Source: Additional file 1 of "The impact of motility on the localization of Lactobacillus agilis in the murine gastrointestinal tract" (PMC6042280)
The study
The authors compare two strains of the gut bacterium Lactobacillus agilis, BKN88 (wild-type motB gene, a subculture of the chicken isolate JCM 1048) and BKN134 (a single amino acid change, D23A, in the flagellar motor protein MotB), in culture, in mice and in mucus assays, to ask what motility does in gut colonization.

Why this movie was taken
It is part of the basic description of the strains. It shows BKN88, the wild-type strain; a companion movie shows the motB mutant. Live bacteria were viewed with an optical (Keyence) microscope. There is a single greyscale panel with black bars at both sides; no fluorescent marker is mentioned, and cells appear as small rods with a shadowed relief look on a grey background. The optical contrast method, medium and temperature during filming are not stated. No clock or scale bar is visible in the frames supplied, and the frame interval and magnification are not given.

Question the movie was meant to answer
Do BKN88 cells move by themselves under the microscope, and if so, how and how many of them?

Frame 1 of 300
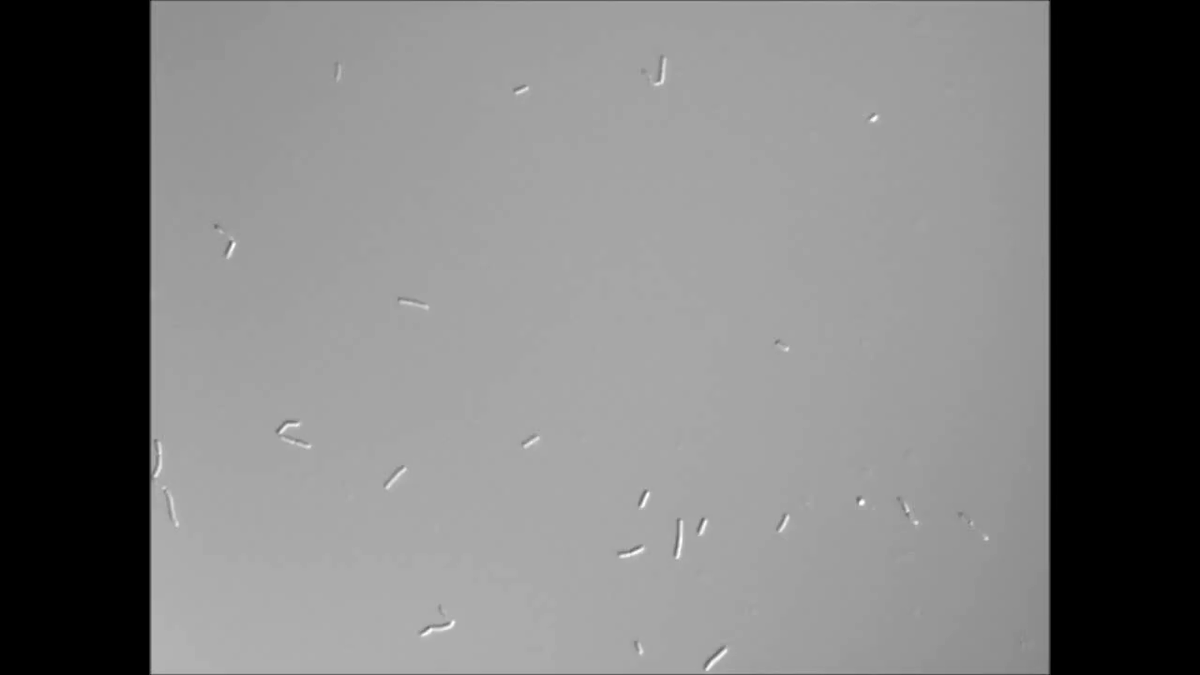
BKN88 is a flagellated *Lactobacillus agilis*, a Gram-positive gut rod that can swim, which is unusual in its genus. In flagellated bacteria generally, each flagellum is a helical filament turned by a rotary motor in the cell envelope. Around the rotor sit stators made of MotA and MotB, which let ions, usually protons, flow into the cell and turn that flow into torque; MotB also anchors the stator to the cell wall. A conserved aspartate in MotB carries the ion, so the D23A change in BKN134 probably leaves flagella that cannot turn. This movie asks what wild-type cells do with the motor intact.

The population is sparse, roughly two dozen cells or short chains, mostly well separated, so collisions should matter little. Short single rods lie beside longer ones and bent or hinged forms, probably daughters still joined after division. A few cells are foreshortened to near dots, suggesting they are tilted or end-on, and some thin, beaded forms may be damaged or out of focus. The filaments themselves are too thin to see here, and one frame cannot separate swimmers from stuck cells. The test will be whether cells travel along their own paths, in different directions, rather than jiggling or drifting together.

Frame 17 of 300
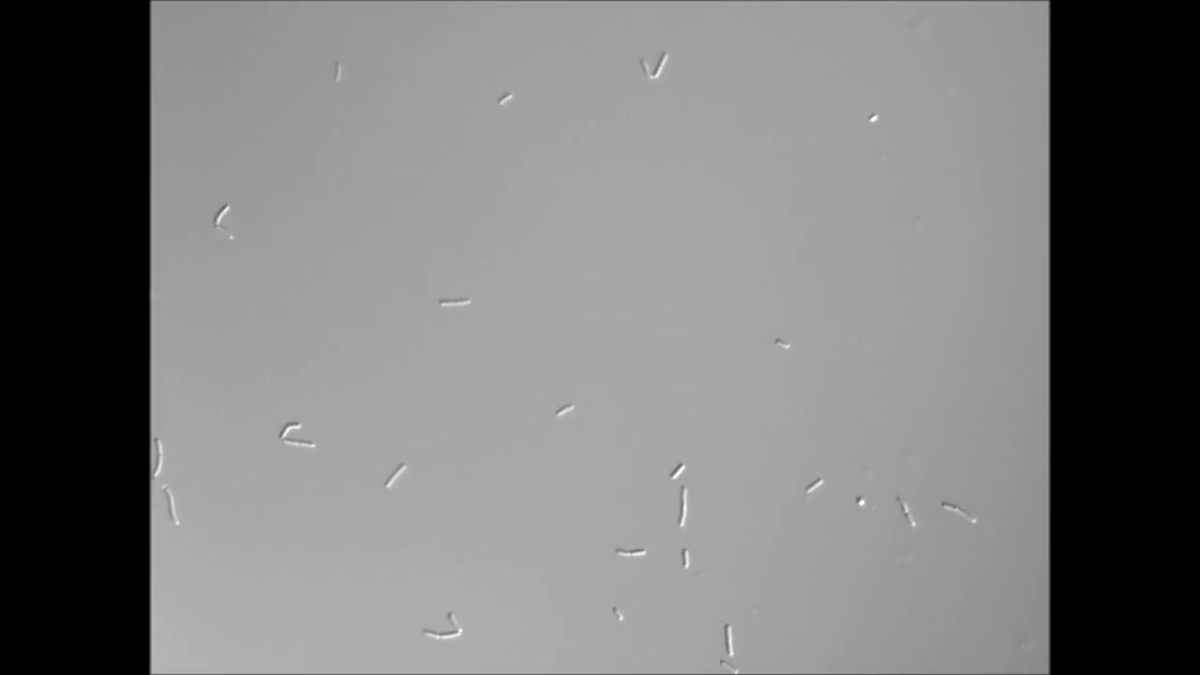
BKN88 cells are swimming under their own power: roughly ten of the two dozen cells or chains travel, most of them about one to two body lengths, each on its own course. Several single rods head steadily one way, nearly along their long axis, while in the central cluster a short rod slips past a longer one in the opposite direction. Others go sideways or back, and many neighbours hold position, so bulk flow cannot explain this. Rotating flagella are probably pushing these rods; their small swings in orientation fit a body wobbling against filament torque. No mover clearly stops and reorients yet.

The non-travellers are probably stuck to the glass or lack working flagella. Hinged forms instead swivel and change angle, most clearly the pair on the left, perhaps because joined cells push against each other, though Brownian flexing could contribute. One beaded form near the right edge now looks like fuller rods, favouring tilt or defocus over damage.

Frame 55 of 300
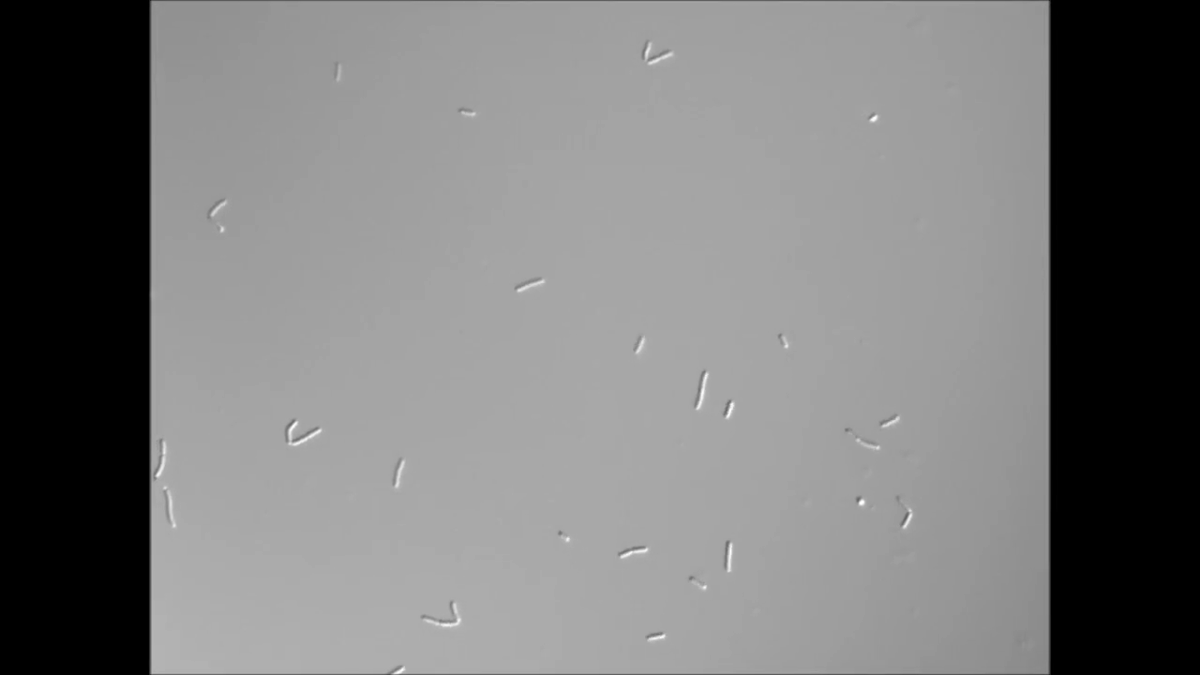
BKN88 swimmers sustain their runs: about ten cells or chains travel roughly two to five body lengths, too far and too steady for Brownian jiggling. In the central cluster the long rod catches and overtakes the short one ahead of it. Many movers share a sideways component and two hinged forms shift slightly the same way, so weak drift may contribute, but speeds differ and a few cells go against it.

Joined cells can swim too, which amends my last note: near the right side a two-cell chain crosses the path of a single rod, so its motors still give net thrust.

Runs bend rather than reverse. One central rod turns gradually, perhaps from hydrodynamic drag near the glass, whereas the short rod below the cluster swings round and makes little headway, possibly a tumble.

Two folded chains turn as whole bodies with little change of shape or place: the one at the top by about 55° clockwise, the one at the left-centre by about 35° the other way. The hinged chain beside the fixed dot-like cell instead folds in place, suggesting attachment at one point. Whether motors or thermal motion turn them is unclear so far.

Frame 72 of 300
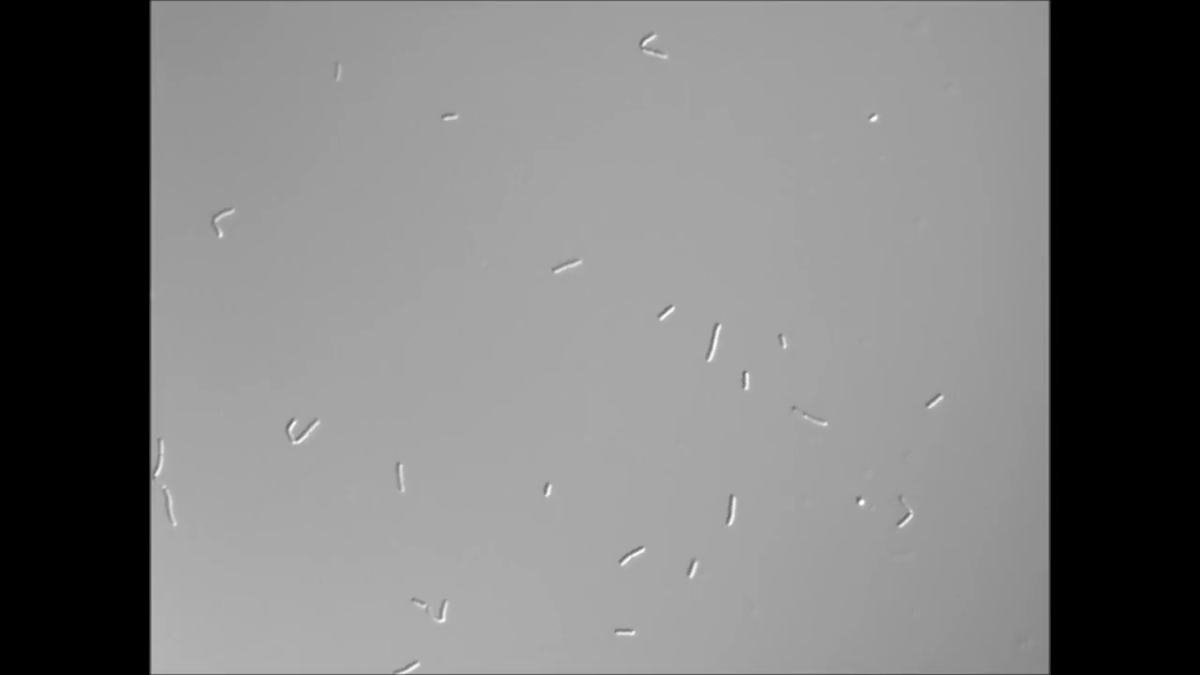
BKN88 swimmers keep running without any visible reversal: about ten cells or chains advance roughly one to three body lengths. The two-cell chain and the single rod it crossed near the right side now separate in opposite directions, which uniform drift cannot explain, although many swimmers still share one general heading.

Body length seems to affect steadiness. In the central cluster the long rod holds its axis nearly constant and pulls further ahead, while the short rod beside it swings by tens of degrees and back yet keeps its overall course. Rotational drag rises steeply with length, so a short body probably wobbles more from filament torque and thermal kicks.

The short rod lowest in the group turns steadily one way through roughly 100° while advancing about one length. That looks more like a slow turn, perhaps surface circling or partial tethering, than an abrupt tumble.

The two folded chains each turn by about another 25–30°, in the same opposite senses as before and with little travel. Turning that keeps its sense favours motor torque on a bent body over random thermal rotation. The fixed cells remain fixed.

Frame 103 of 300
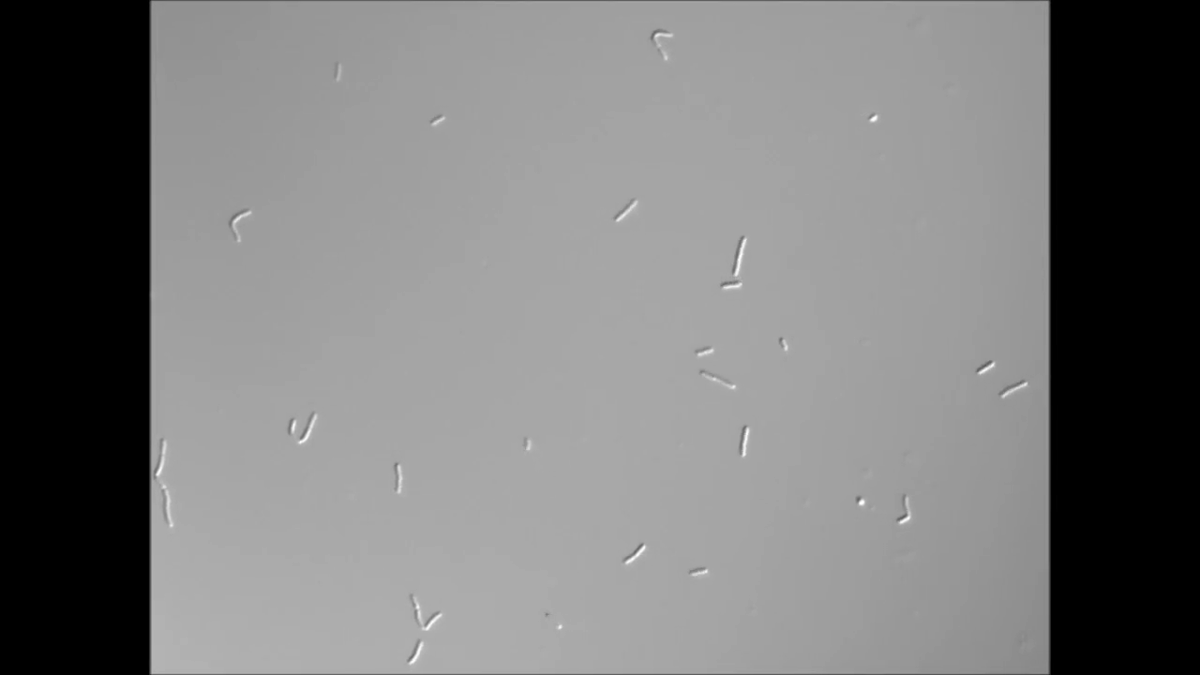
BKN88 cells keep swimming: nine or ten cells or chains advance about two to four body lengths without a clear reversal. Headings fan out. The long central rod holds its axis, the slender two-cell chain cruises at a right angle or so to it, and a rod entering from the right edge passes close to another going the opposite way, so motors rather than flow dominate.

A short rod reaches the long rod's rear, swings by a few tens of degrees and ends just behind it as the long one moves on. Contact or disturbed fluid may have turned it, though they could lie at different depths; they do not stick. Nearby swimmers curve in opposite senses, which weakens surface circling as a general explanation.

A very short rod left of centre ends a long straight run: it slows sharply, briefly shrinks to a dot as it tips toward the viewing axis, and swings about with little headway. Another short rod rotates more than 90° with little travel, perhaps loosely tethered. The folded chain at the top turns clockwise by a further 60° or so, still as a rigid shape.

One correction: swimmers become thin and beaded at one particular angle, then look solid again, so that look is mainly an optical orientation effect, not evidence of damage.

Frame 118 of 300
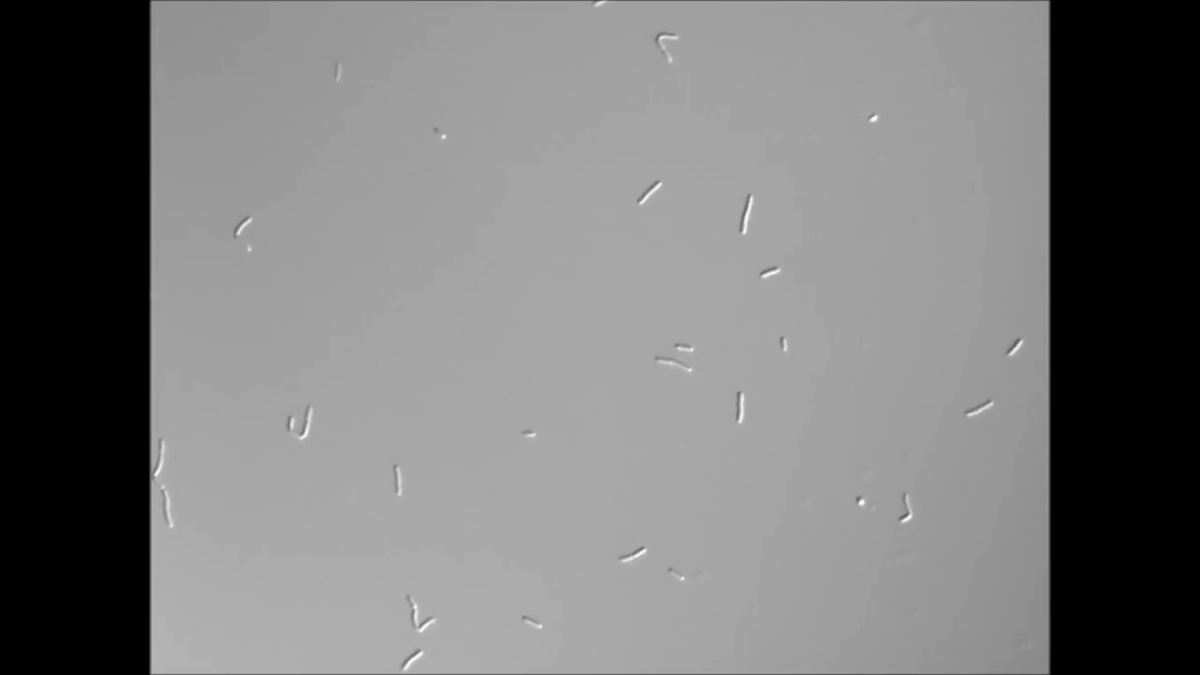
BKN88 cells go on swimming: nine or ten cells or chains advance about one to two body lengths, and a new one enters at the edge. The short rod that came up behind the long central rod has crossed its wake and now leaves along its own axis, some 60° away from the long rod's course. Its heading is only about 15° from the one it held just before they met, and it was already bending that way, so the encounter barely deflected it. The two cover similar distances despite a twofold length difference. Longer cells probably carry more flagella, which would offset their drag, but a short rod swimming alongside the two-cell chain covers only about half the chain's distance.

That short rod and another near the bottom swing through wide angles and largely back while still progressing, again fitting wobble rather than tumbling. Near the right edge, the passing pair separate in opposite directions.

The very short rod left of centre stays stalled: it turns from upright to lying across its old course and tips end-on once more, as a tumble, a brief tether or a regrouping of its flagella might look. Another small rod turns far but travels little, so rotation alone is weak evidence of propulsion.

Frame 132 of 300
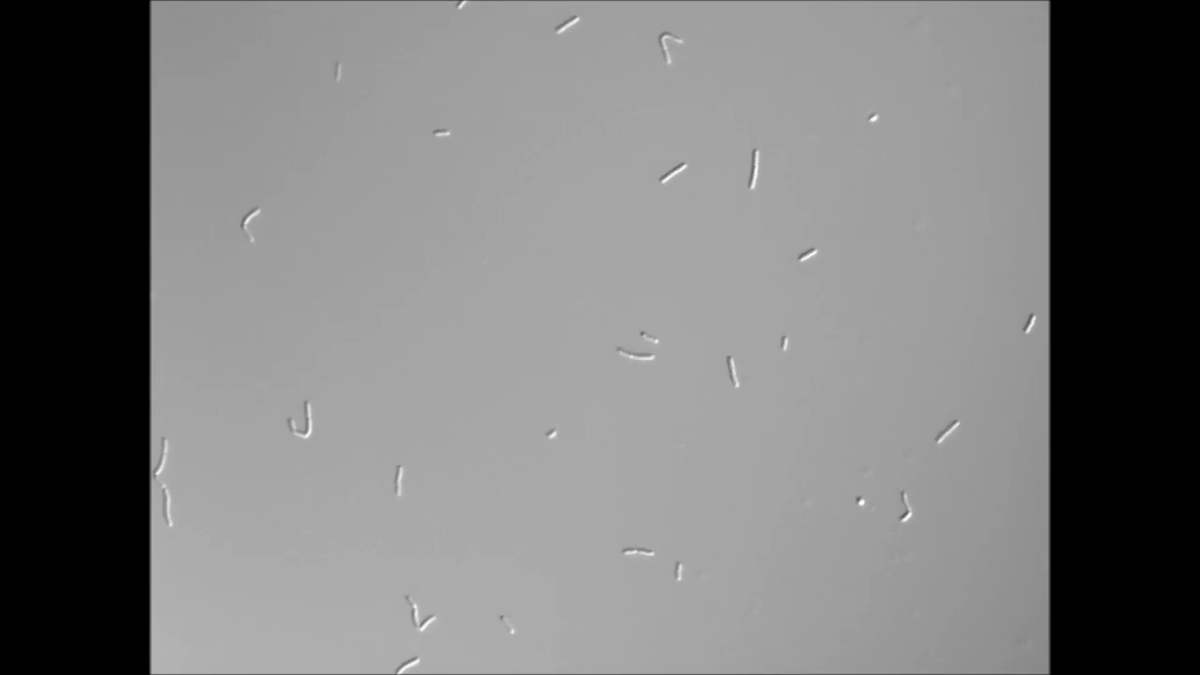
A stalled BKN88 rod resumes swimming on a nearly opposite course. The very short rod left of centre, which had swum steadily up and leftward before it stalled, now travels one to one and a half lengths to the right while its axis swings, a change of heading of roughly 130–140°. Because it tipped end-on during the stall, I cannot tell whether the body turned around or the other pole now leads.

Most others simply run on: eleven or so of about 28 cells and chains advance, mostly by one to two body lengths, and another rod enters at the edge. The long central rod and the short rod that crossed behind it move further apart, each nearly along its own axis. The short rod's course now bends gently back toward its heading before they met, so the encounter left little lasting effect.

The two again cover similar distances, and the short rod beside the two-cell chain now nearly keeps pace with it. That amends my last note: its lag was temporary, so speed does not simply follow length. Thrust probably scales roughly with drag as cells lengthen and carry more flagella, though filaments are not visible here. The chain flexes at its middle without losing its course.

Another short rod, higher up, turns widely but stays in place, and hinged forms barely shift.

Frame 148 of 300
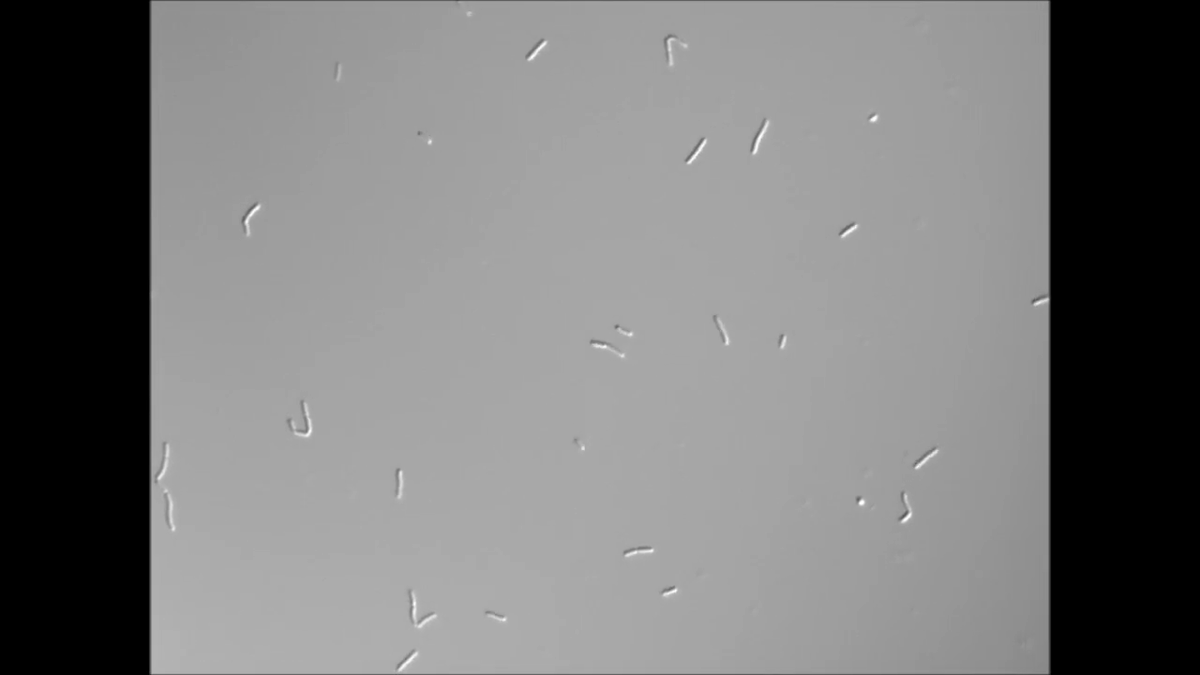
BKN88 swimmers keep up their runs, and a repeated rocking now shows more clearly in several of them. About eleven cells or chains advance, mostly one to two lengths, upward, sideways and downward with no visible reversal. The rod near the right edge tilts one way, then the other, and repeats this while holding its course; two central rods rock similarly. Repeated rocking with steady progress favours a body counter-rotating and wobbling against its flagella over random thermal kicks, though the true rate is uncertain.

The short rod that crossed behind the long central rod now covers about one and a half times its distance, so their earlier match was not fixed. The two-cell chain and its short companion still travel together; the companion swings widely and back without losing its heading.

The upper-left short rod creeps about one length while turning. It had made a slow, straight run of about six lengths until around frame 85 while fixed cells stayed put, so it is probably a weak or interrupted swimmer rather than a drifting one. Hinged chains flex and shift only slightly.

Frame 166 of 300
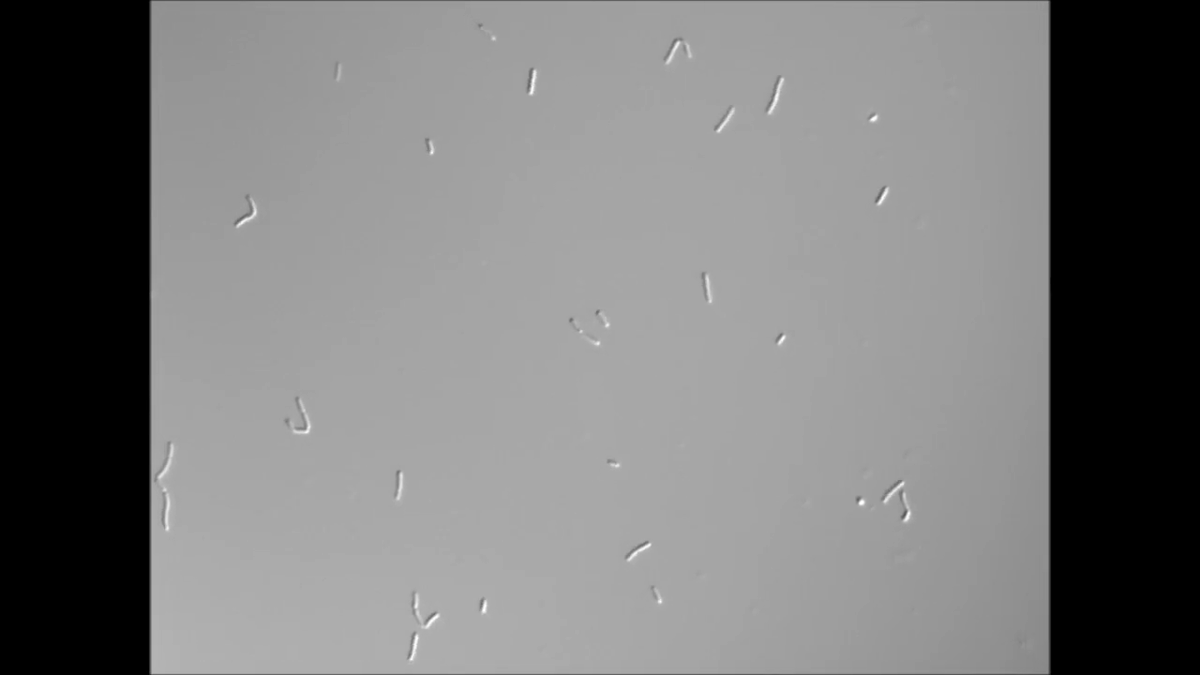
BKN88 cells swim on past obstacles without sticking or visibly reversing: about a dozen cells or chains advance, mostly one to two and a half body lengths, while one rod enters and another leaves the field. Near the right side, a single rod reaches the free end of the anchored hinged chain, seems to overlap it, then passes beside it on nearly the same heading. The chain stays put, so they probably lie at slightly different depths or make only brief, weak contact.

The two-cell chain bends more at its middle yet keeps travelling. Its short companion swings through a wide angle and back, then further, without losing its course, as expected if flagellar torque rocks short bodies.

The hinged pair at the left straightens and folds the opposite way with little travel. Its division joint therefore seems to be a loose pivot without a fixed angle. Motor torque or thermal motion could drive this; growth could not flip the bend back and forth like this.

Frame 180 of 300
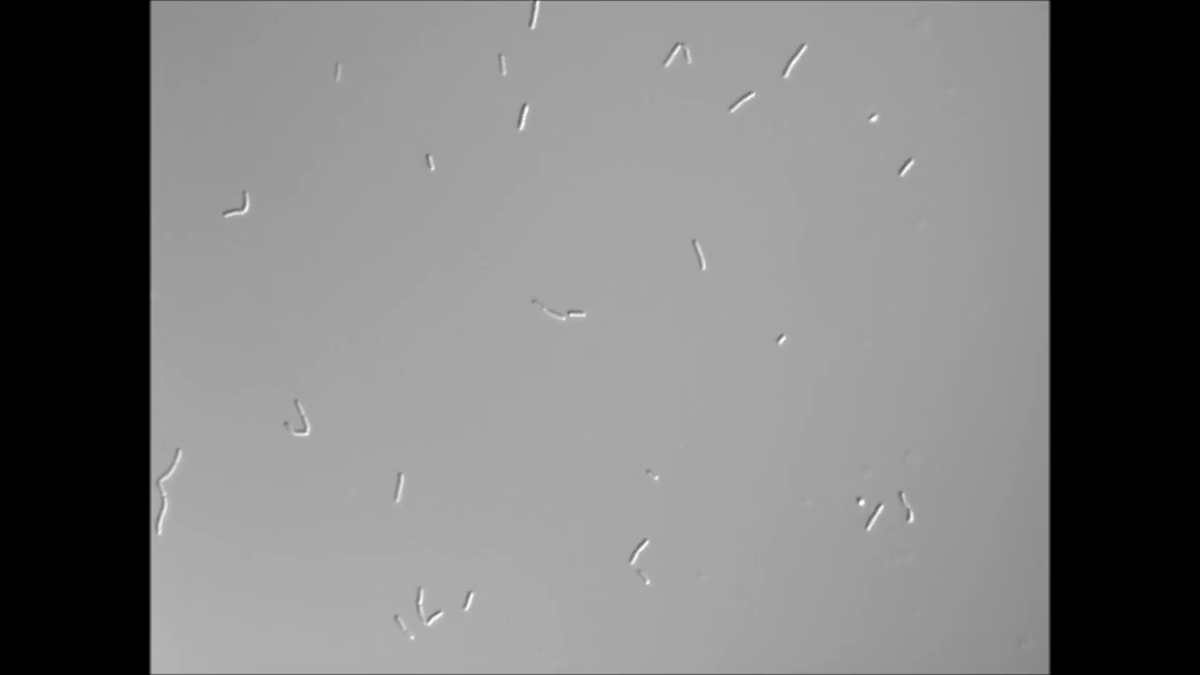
BKN88 cells still swim without visible reversal, and about half of the 27 or so cells and chains now travel, mostly one to two body lengths. Near the right side, the single rod pulls fully clear of the anchored hinged chain and heads past the fixed dot-like cell, so any contact with the chain was brief and did not hold it. A rod entering from the top follows another downward, while the long central rod goes upward, so headings remain mixed.

The short companion loses ground to the two-cell chain, swings repeatedly, then lies across the chain's course just behind its rear end. Each sideways swing probably costs it headway; touching the chain or being turned by its flow could also explain this, and overlap at different depths is possible.

A very short rod below the centre covers about three of its own lengths, so small bodies can swim well. Near the bottom, one rod turns as it passes a branched, hinged chain. The left hinged pair creeps slightly while bending.

